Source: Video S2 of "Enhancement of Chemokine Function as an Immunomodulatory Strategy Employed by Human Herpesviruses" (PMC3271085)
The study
The authors ask whether glycoprotein G of herpes simplex virus types 1 and 2 interacts with chemokines, the secreted proteins that guide migrating leukocytes, and whether it affects what chemokines do. SgG2 is a recombinant, soluble form of the HSV-2 protein.

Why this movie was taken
It is the chemokine-plus-SgG2 condition; companion movies show chemokine alone and SgG2 alone. Monocytes freshly isolated from healthy donors' blood sit on glass coated with poly-D-lysine and VCAM-1. CXCL12β (100 nM), pre-incubated with SgG2 (molar ratio 1:50, 30 min, room temperature), is dispensed from a micropipette at constant backpressure. The micropipette is not evident in the first frame but is in view in the last. Single panel, transmitted-light DIC, 63× magnification, no fluorescent marker. The caption gives one frame every 10 s, but the printed clock runs from 00:00 to 19:10 over 231 frames, which, read as min:s, is about 5 s per frame; this mismatch is unresolved. No scale bar is seen.

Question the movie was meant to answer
How do the monocytes behave over time, in shape, movement and position relative to the micropipette, when CXCL12β with SgG2 is dispensed?

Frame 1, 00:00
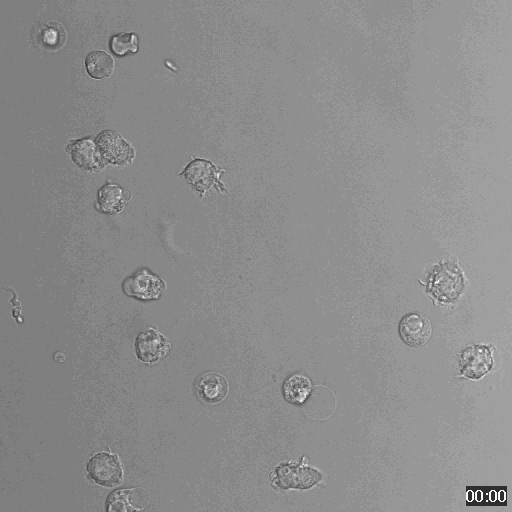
Human monocytes, freshly taken from blood, rest on a mimic of inflamed vessel wall: VCAM-1, which their α4β1 integrin binds, over poly-D-lysine, which holds cells by charge alone. From other work, CXCL12 acts on these cells mainly through the Gi-coupled receptor CXCR4. Signalling that is stronger on one side drives Rac- and Cdc42-dependent actin assembly there, while RhoA and myosin II contract the rear, so a round cell becomes polarised and crawls up the gradient. A micropipette will supply that gradient as a point source, here of CXCL12β pre-mixed with excess SgG2. The experiment asks whether the viral protein leaves this guidance unchanged, weakens it or strengthens it.

At the start the monocytes are attached but share no direction. Many are roundish and bear ruffles or short spikes on several sides, so their actin cortex is already active, probably from adhesion and handling. One cell low in the field is elongated, but a single frame cannot show whether it is migrating. Others are smooth and round, perhaps resting or weakly attached, and a few carry large clear blebs, suggesting damage, so not every cell may be able to respond. No pipette is evident in the cell-free central area, making this the baseline.

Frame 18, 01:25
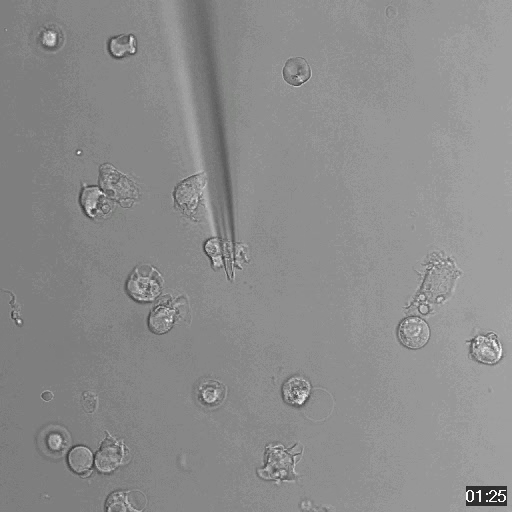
The monocytes nearest the pipette have found the source and polarised toward it within about 30 s of its arrival, so CXCL12β pre-mixed with SgG2 still appears able to guide them. By 00:30 neighbours on opposite sides both push ruffled fronts toward the tip, and by 00:55 those fronts converge there. Their opposed headings argue against flow or drift and suggest Gi signalling steering Rac-driven actin to each cell's near side, with myosin II retracting the rear. Whether SgG2 strengthens this needs the chemokine-alone movie.

Between 01:10 and 01:25 the tip is moved away, and one cell travels with it by over two cell diameters. That is too fast for crawling, so it is probably stuck to the glass and towed. The cell below the original cluster now extends a thin lamella on its tip-facing side, while several smooth round or blebbed cells stay inert. Another smooth round cell drifts steadily away, probably unattached and carried by fluid.

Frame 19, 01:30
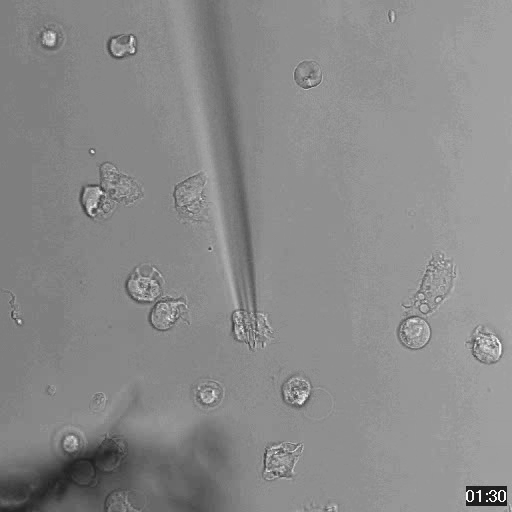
The chemokine source has been moved again, and the attached monocytes have had only seconds to read the new gradient, so no new migration is visible yet. The ruffled cell material at the tip, which may be two cells flanking it rather than one, travels with it by another two cell diameters in 5 s, confirming passive towing.

The thin lamella of the cell below the original cluster folds back into a shorter ruffle still facing the pipette. This probably reflects quick actin turnover and weak anchorage of the edge, although the displaced source could contribute. The spiky cell low in the field draws in some projections and becomes squarer, without a clear front.

Smooth round cells and small particles in separate places shift the same way, whereas spread cells hold position. That supports fluid carrying loose cells while adhesion, probably α4β1–VCAM-1 plus poly-D-lysine, anchors the rest. A blurred object, possibly another tool, now shades the lower cells, so their responses cannot be judged.

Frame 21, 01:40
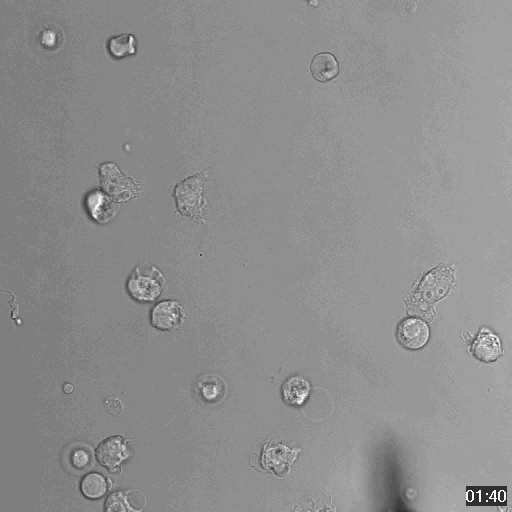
The chemokine source is gone from the field, so the monocytes are now running on whatever CXCL12β remains as the gradient diffuses away. The pipette, with its attached cell material, was still present at 01:35 and has left by 01:40; the cells that stayed show no net migration.

The monocyte that had folded back its lamella draws it in further, leaving a nearly round body with short ruffles on the formerly tip-facing side. Much of this retraction preceded the removal, so it probably reflects a poorly anchored front collapsing faster than actin rebuilds it, rather than simple loss of signal. The squarish cell low in the field puts out a thin veil on its far side while keeping ruffles elsewhere, again without a single front. Now unshaded, a lower monocyte shows ruffles on one flank, roughly toward the centre.

Loose round cells drift together, as does the shading object, which looked irregular and debris-like at 01:35, weakening my suggestion of a second tool.

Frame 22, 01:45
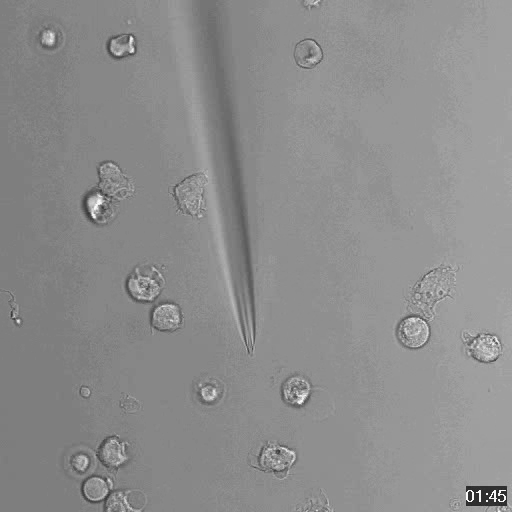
The monocytes have their point source back, less than 10 s after it left, but they have had under 5 s to sense it, so this is effectively a fresh start rather than a response. The pipette returns with a clean tip, so the towed cell material was lost or removed out of view, and chemokine can now leave an opening not visibly covered by cells.

Several attached cells have withdrawn protrusions. The formerly lamella-bearing monocyte has lost most of its tip-facing ruffles and looks compact, while the spread cell of the upper-left pair draws in its ruffled edge. This may reflect the fading gradient, though ordinary actin turnover would look alike. The squarish low cell instead reshapes its edge, bulging away from the tip, so it is still unpolarised.

Loose material now moves in different directions, a round cell up and leftward and small particles rightward, probably in fluid stirred by the incoming pipette; the anchored bodies hardly move.

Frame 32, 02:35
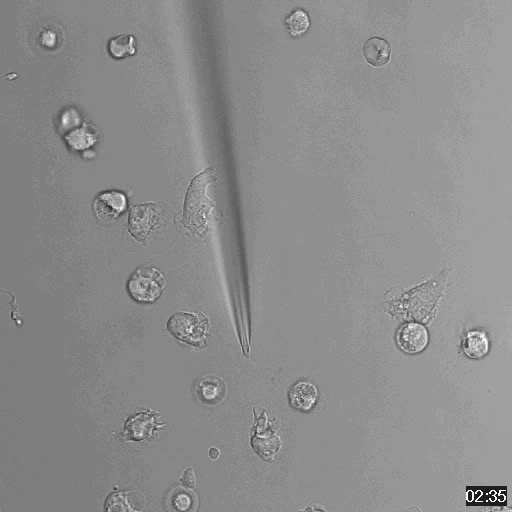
The returned source now recruits monocytes from several directions, the clearest chemotaxis so far. By 01:55 the compact monocyte beside the tip has rebuilt a ruffled front on its tip-facing side, so its earlier rounding had not cost it responsiveness. The squarish low cell, previously without an axis, now extends ruffles and spikes toward the tip and follows with its body; a lower-left cell advances steadily, just over one cell diameter. To the right, a spread cell pushes a lamella tipward while its opposite end narrows into a tail. The spread cell of the upper-left pair slides past its bright partner, thinning and then gathering itself; from 02:15 the partner, still in contact, shifts tipward by about two-thirds of a diameter without a front of its own, so it is probably towed.

These converging headings fit Gi-biased Rac/Cdc42 protrusion at the front with myosin II at the rear, and fluid cannot explain them: loose cells mostly drift rightward. CXCL12β with SgG2 thus remains attractive, although enhancement still needs the chemokine-alone movie. Several neighbours, including one ruffled cell, stay put, so responsiveness is uneven.

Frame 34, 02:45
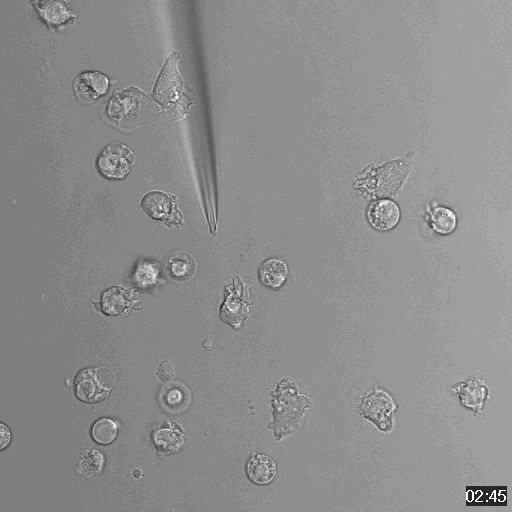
The monocytes keep crawling toward an undisturbed source. The view shifts, carrying pipette and anchored cells together, so only movement relative to neighbours counts as migration. The squarish low cell advances further behind its spiky front, while the cell beside the tip gathers its ruffles into one lobe aimed at the opening.

To the right, the spread cell draws in its tail behind a tip-facing front, and its smaller neighbour now bears short protrusions on that side, suggesting that sensing reaches well beyond the nearest cells. Newly exposed lower cells include one with a ruffled front and a knob-like rear, roughly aligned with the source.

The spread cell of the upper-left pair throws out a broad, thin lamella within 5 s, reaching the elongated cell beside the pipette. Its bright partner keeps moving with it, by about another third of a diameter, which supports towing through contact. A suspended cell drifts into focus, apparently settling.

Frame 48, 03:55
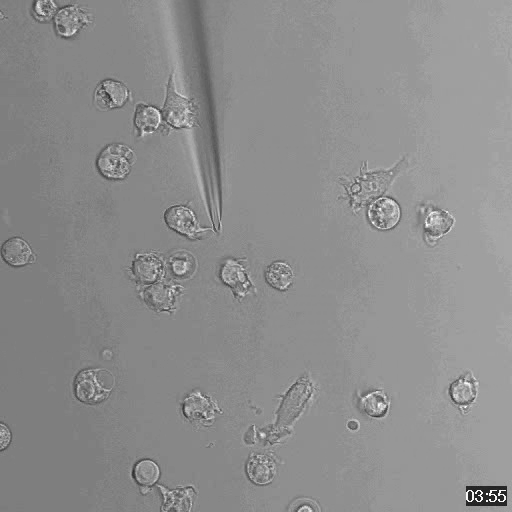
The monocytes are closing on a nearly stationary source, and one has now reached it. The cell beside the tip advances nearly a body diameter in 70 s in protrusion cycles: its lobe enlarges by 03:10, retracts to a near-round cell by 03:45, then re-forms as a thin process touching the opening. Repeated protrusion in one direction suggests that the gradient sets where Rac-driven actin restarts, not that it holds one front stable.

The formerly squarish cell also moves up about one diameter but now bears projections away from the tip, so its polarity is loosening. The upper-left spread cell alternates between lamella and compact body while advancing. Lower cells move inward while loose round cells drift down and rightward, again excluding simple flow. The far-right cells mostly reshape without clear advance.

The suspended cell has settled and now ruffles around much of its edge, so it is probably adhering, still without a front.

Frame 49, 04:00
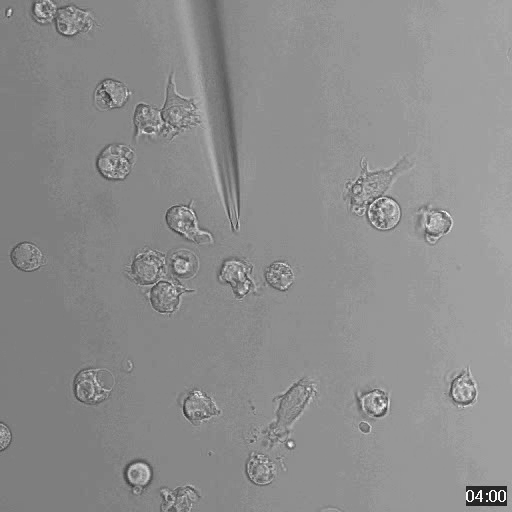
The source shifts about half a cell diameter away from the leading monocyte, breaking their brief contact, but the cell keeps its front. The thin process that touched the opening shortens into a blunt, veil-like lobe on the same side while the body stays put. The cell was therefore not firmly stuck to the glass, unlike the one towed earlier. The change is probably recoil plus new Rac-driven spreading; 5 s is too short to call it re-aiming at the new position.

Other cells mainly remodel their edges. In the cluster below the tip, the lowest cell rounds up and sends one spike rightward, roughly toward the source. The upper-left spread cell keeps ruffles facing the pipette, and its partner flattens. The right-hand spread cell replaces fine spikes with a blunt, knobbly edge on its source-facing side.

A far-left cell shifts rightward within 5 s, and small particles move similarly, so this is probably fluid drift rather than chemotaxis.

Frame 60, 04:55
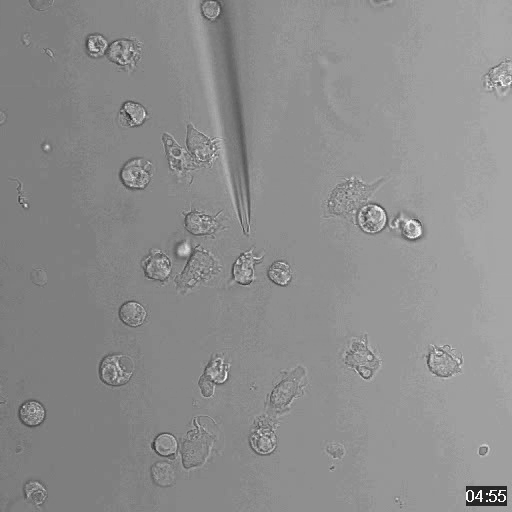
Monocytes on several sides of a nearly stationary source are now advancing at once. The view scales down by about 14% between 04:30 and 04:40, so the uniform shrinkage is not contraction, and I judge movement against inert neighbours.

In the cluster, the cell that had sent out one spike flattens into a broad sheet and moves about a diameter toward the tip, past a smooth neighbour that shifts out of focus, perhaps pushed aside. The two touching cells beside the shaft travel down toward the opening, the nearer one reeling in its long upper tail, which suggests myosin II-driven rear retraction. Several lower cells move upward, one trailing a knob-like rear. These opposed headings, including more distant cells that earlier mostly reshaped, fit a wider gradient.

The leading cell advances little: its lobe collapses by 04:20, then new tip-facing protrusions form from 04:35, another restart in the same direction. The far-left cell keeps drifting down and rightward, supporting passive transport.

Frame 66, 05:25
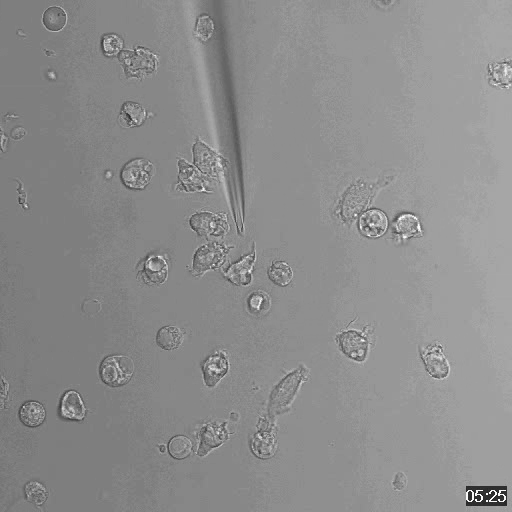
The monocytes are now packing in around the opening from the left and below, with further ones following. The one just below the tip leans over, broadens its base and by 05:20 sends a thin process to the opening, then shortens it within 5 s although the pipette hardly moves, so contact alone does not hold the process out. Its neighbour to the left swaps fine spikes for a broad tip-facing lobe, and the sheet-like cell contracts into a compact body about half a diameter closer. The pair beside the shaft slides further down.

Farther out, two lower cells absorb their knob-like rears behind upward fronts, and the far-right one narrows into a clear front and rounded rear, suggesting the gradient reaches that far. The right-hand spread cell, however, pulls in its front and gains no ground, perhaps held by its tail.

The smooth neighbour I thought was pushed aside probably floats free: it passes across the sheet-like cell, down and rightward like other loose cells.

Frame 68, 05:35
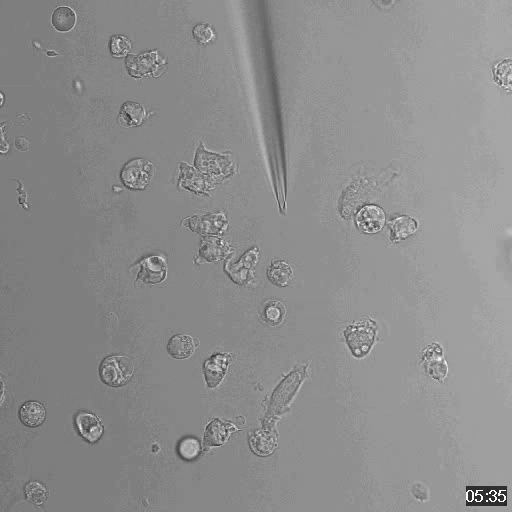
The source has moved away in two steps, nearly two cell diameters rightward and up, so the crowded monocytes now face a wider gap and have had only seconds to re-aim. None is carried along, so they were not firmly stuck to the pipette.

The upper cell of the pair beside the shaft spreads a broad sheet on its pipette-facing side while its upper tail shortens. This fits Rac-driven protrusion with rear retraction, though the departing shaft may simply have uncovered its edge. The cell below the former tip holds its thin process at 05:30, then draws it into a blunt apex by 05:35, so that front is probably being remodelled rather than abandoned. The leading cell tapers at its rear without advancing, and the sheet-like cell below it compacts further.

To the right, the lower cell replaces its spikes with a broad ruffled front and edges upward, while the right-hand spread cell thins without clear gain. The upper-left pair shifts rightward together, but nearby loose cells do too, so drift may contribute.

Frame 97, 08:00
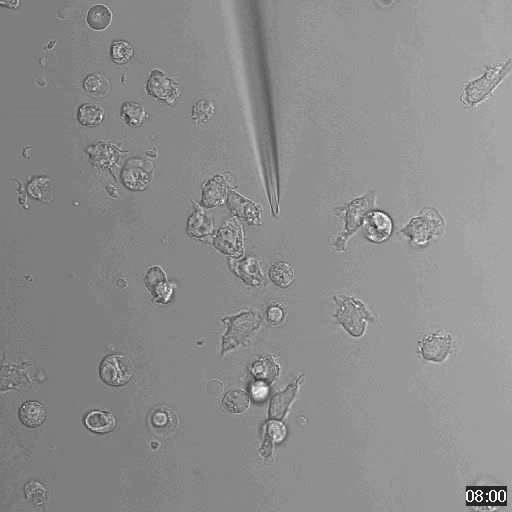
The monocytes have re-aimed at the moved source and are streaming to it, though unevenly. The pair beside the shaft and the two cells below them join by 06:50, and the group advances until one elongated member lies about a cell diameter from the opening. Crowding makes individual identities uncertain.

Two lower monocytes crawl up and rightward, about 1.5 and 3 diameters. The farther one appears to tow a smooth round cell by a short connection, while another loose cell drifts down and rightward, so flow cannot explain their advance. The upper-left spread cell leaves its bright partner behind, favouring active crawling there. A far-right monocyte elongates inward, ruffled end first. A spread cell entering from the left travels about three diameters, but a neighbouring round cell moves similarly, so drift may contribute.

Not all obey: the cell below the former tip rounds up and re-protrudes without gain, and the right-hand spread cell's small neighbour spreads away from the source, perhaps where the gradient is weak.

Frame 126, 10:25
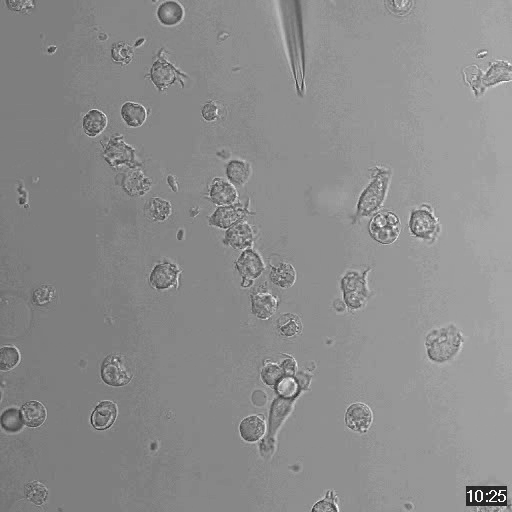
A monocyte completes the chase: by 08:25 the leading elongated cell meets the opening, and by 08:50 it is rounded around it. From 09:00 it holds a large clear compartment bordered by a crescent of cytoplasm, more like swelling, perhaps inflation or injury by the outflow, than normal spreading, and it may partly block delivery. When the source moves up and rightward after 09:45, the ballooned cell comes off the glass and is carried nearly four diameters by 09:55, so it had stuck to the pipette. By 10:00 the tip is clean, the cell's fate unseen, and by 10:10 the source settles about five diameters above its old place.

The followers form a line toward the old tip position, a compact monocyte from below having joined it. They are now mostly short and spiky with little net advance, as expected if a more distant source gives a shallower, shifting gradient.

The right-hand spread cell had stretched a long process away from the old source, so that was not simple chemotaxis. When the tip passes about a diameter from this process at 10:00, its end fans into a broad ruffle within 5 s, probably a fast local response; the cell then shortens, tapered at the rear. The monocyte below it has climbed about one diameter.

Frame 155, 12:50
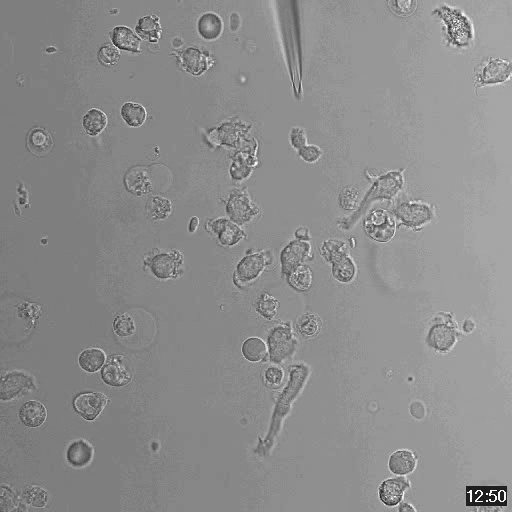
Given more than two minutes of a nearly still source, the monocytes re-orient and crawl to it, so the followers' earlier stall was probably a re-aiming lag rather than a gradient too shallow to read. A small, lightly spiked cell leaves the top of the old line and leads, climbing nearly three diameters to within two of the opening. The longest path is that of a ruffled monocyte at the upper left: it leaves its neighbours and advances steadily about four diameters tipward until it meets the top of the old line. The lowest line member climbs about two diameters, squeezing past a granular cell. Rightward drift of smooth loose cells could aid the rightward part of these paths, but not the climbs.

On the right, the spread cell fans out upward but keeps a long tail in place, so it stretches rather than travels, probably because rear adhesions fail to release. The cell below it gains about one diameter and ends with a ruffled front and rounded rear. Low in the field, a ruffled cell rises with a smooth sphere alongside, again suggesting towing.

One granular left-hand cell develops a large clear bleb, probably membrane detaching from its cortex during injury.

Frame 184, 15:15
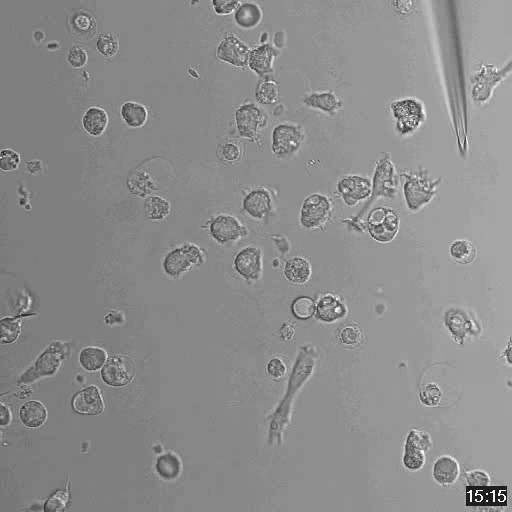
The monocytes keep following the source as it moves, and two reach it from opposite sides. A small cell below the opening climbs to touch it by 13:40. After the pipette shifts nearly three cell diameters rightward by 14:00, that cell elongates and trails slowly after it. A coarsely granular cell, perhaps a contaminating granulocyte, crawls down and leftward until it meets the pipette's flank at 14:35 and the tip by 14:45, against the rightward drift of ballooned, damaged cells. When the source sweeps rightward across it from 15:00, the cell shifts the same way by about half a diameter within 5 s, probably nudged, and is then left behind.

Two followers climb roughly 1.5 and 2.5 diameters, and a lower ruffled monocyte rises about two with its smooth sphere beside it, supporting towing. The upper-left group travels rightward, so drift may contribute there.

The right-hand spread cell points upward but keeps its tail in place, consistent with unreleased rear adhesions. Its neighbour now bears spikes toward the new tip, suggesting rapid Gi-guided actin re-aiming, although the latest move is under 25 s old.

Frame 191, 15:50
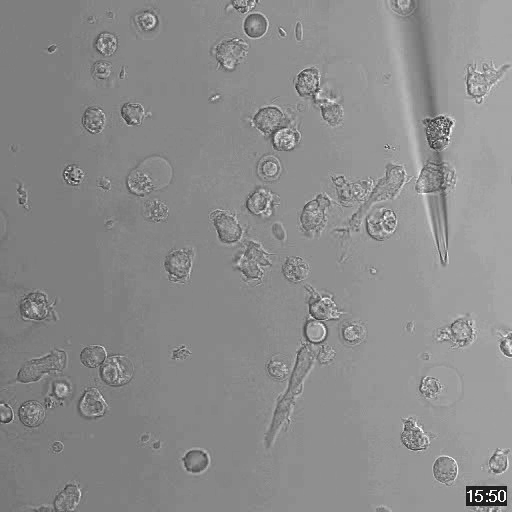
For most of this interval the monocytes re-aim at a source held up and to their right. The spiky neighbour of the right-hand spread cell turns its spikes into a broad ruffled front and advances over half a diameter, supporting rapid Gi-guided re-aiming. The spread cell first draws in its upward front, then by 15:40 stretches rightward, while its tail still holds. A follower to their left also grows a tipward lobe.

The granular cell, left behind by the shaft, travels about a diameter rightward and reaches it again near 15:40. It was clear of the pipette while approaching and had put out a projection on that side, so this advance is probably active rather than another nudge, though rightward drift could help. The same drift may speed an upper-left cell that leaves its spread partner by nearly two diameters.

Below, the smooth sphere swings from beside its ruffled monocyte to underneath, suggesting a flexible attachment.

From 15:40 the tip drops almost four diameters, past the leading cells, so their fronts probably still reflect the older gradient.

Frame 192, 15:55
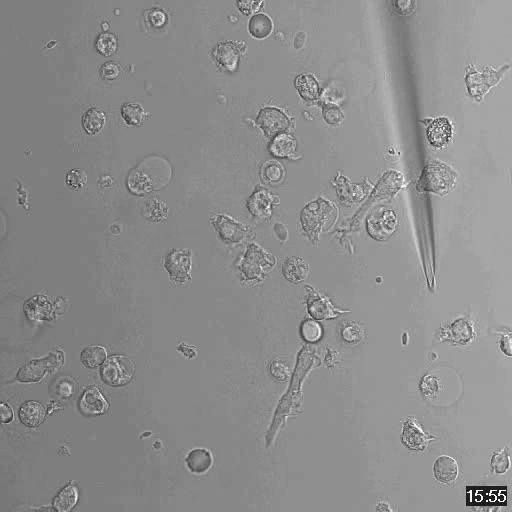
The followers begin to shift protrusion toward the lowered source, about 15 s after it started to drop, while their bodies stay put. The follower left of the stretched right-hand spread cell replaces its narrow upper-right lobe with a broad, smooth-edged sheet along its pipette-facing side. Two cells farther left also extend blunt lobes rightward, and the lower spiky cell above the smooth sphere lengthens a thin process toward the tip. This similar bias in separate cells suggests Gi-guided Rac/Cdc42 activity is moving around the cortex, so the older gradient no longer explains every front. The sheet may be a raised ruffle flattening onto the glass rather than entirely new actin growth.

The tip meanwhile moves another cell diameter down and leftward. The granular cell rounds up but stays behind as the shaft shifts, so it was not firmly attached to it. The spread cell's front blunts while its tail still holds. Loose particles keep drifting rightward, but passive drift would not by itself reshape these edges.

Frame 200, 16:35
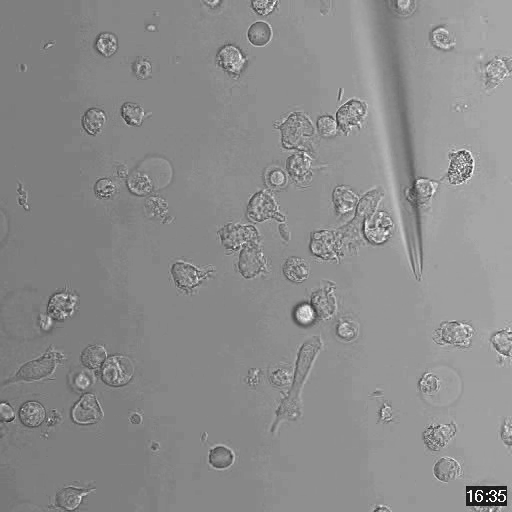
With the source nearly still from 16:00, the monocytes turn their redirected protrusions into movement. The follower with the broad sheet narrows, sends a thin process downward and moves almost one diameter toward the tip's level, though hardly sideways. The stretched spread cell loses its upper front while its long-held lower end widens into a sheet, probably a polarity reversal as Gi signalling moves Rac activity to the new near side. Where these cells overlap, some of that sheet could belong to the follower.

Above, a ruffled monocyte crawls nearly two diameters right and downward, leaving its small companion behind; a loose cell rises rightward, so flow cannot explain the descent. Two line members also shift down and rightward. The granular cell descends but away from the shaft, so drift may contribute.

The cell with the smooth sphere loses its tipward process, so that bias was transient; the sphere swings round it, supporting a flexible attachment. A lower-right cell moves rightward without approaching.

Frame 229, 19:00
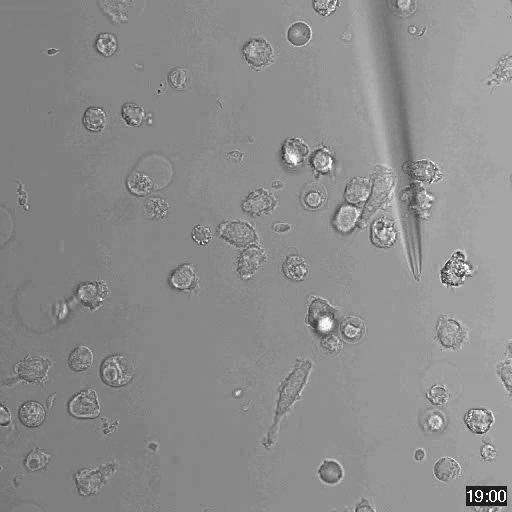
Under a nearly still source, monocyte guidance becomes selective. The granular cell, perhaps a granulocyte, descends about 3.5 diameters and ends roughly one diameter from the opening. Loose cells drift rightward, so drift cannot explain its descent. The ruffled monocyte above crawls about three diameters right and down, crosses the shaft and meets the cell already there. That cell stretches along the shaft by 18:10, then compacts with little gain.

The spread cell's polarity reversal I proposed did not last, or the sheet was partly its neighbour's: by 17:50 it extends up and rightward again, then broadens at that end while its lower end narrows and shifts up, suggesting rear adhesions finally release. Its heading is toward the shaft rather than the tip, so pure chemotaxis is doubtful. The lower-left follower rounds up and brightens by 17:15, briefly elongates over its neighbour near 17:55, then blurs out of focus, probably lifting partly off the substrate.

Several farther cells compact without advancing, perhaps through receptor desensitisation or a shallow gradient. The smooth sphere swings over its partner, again suggesting a flexible tether.

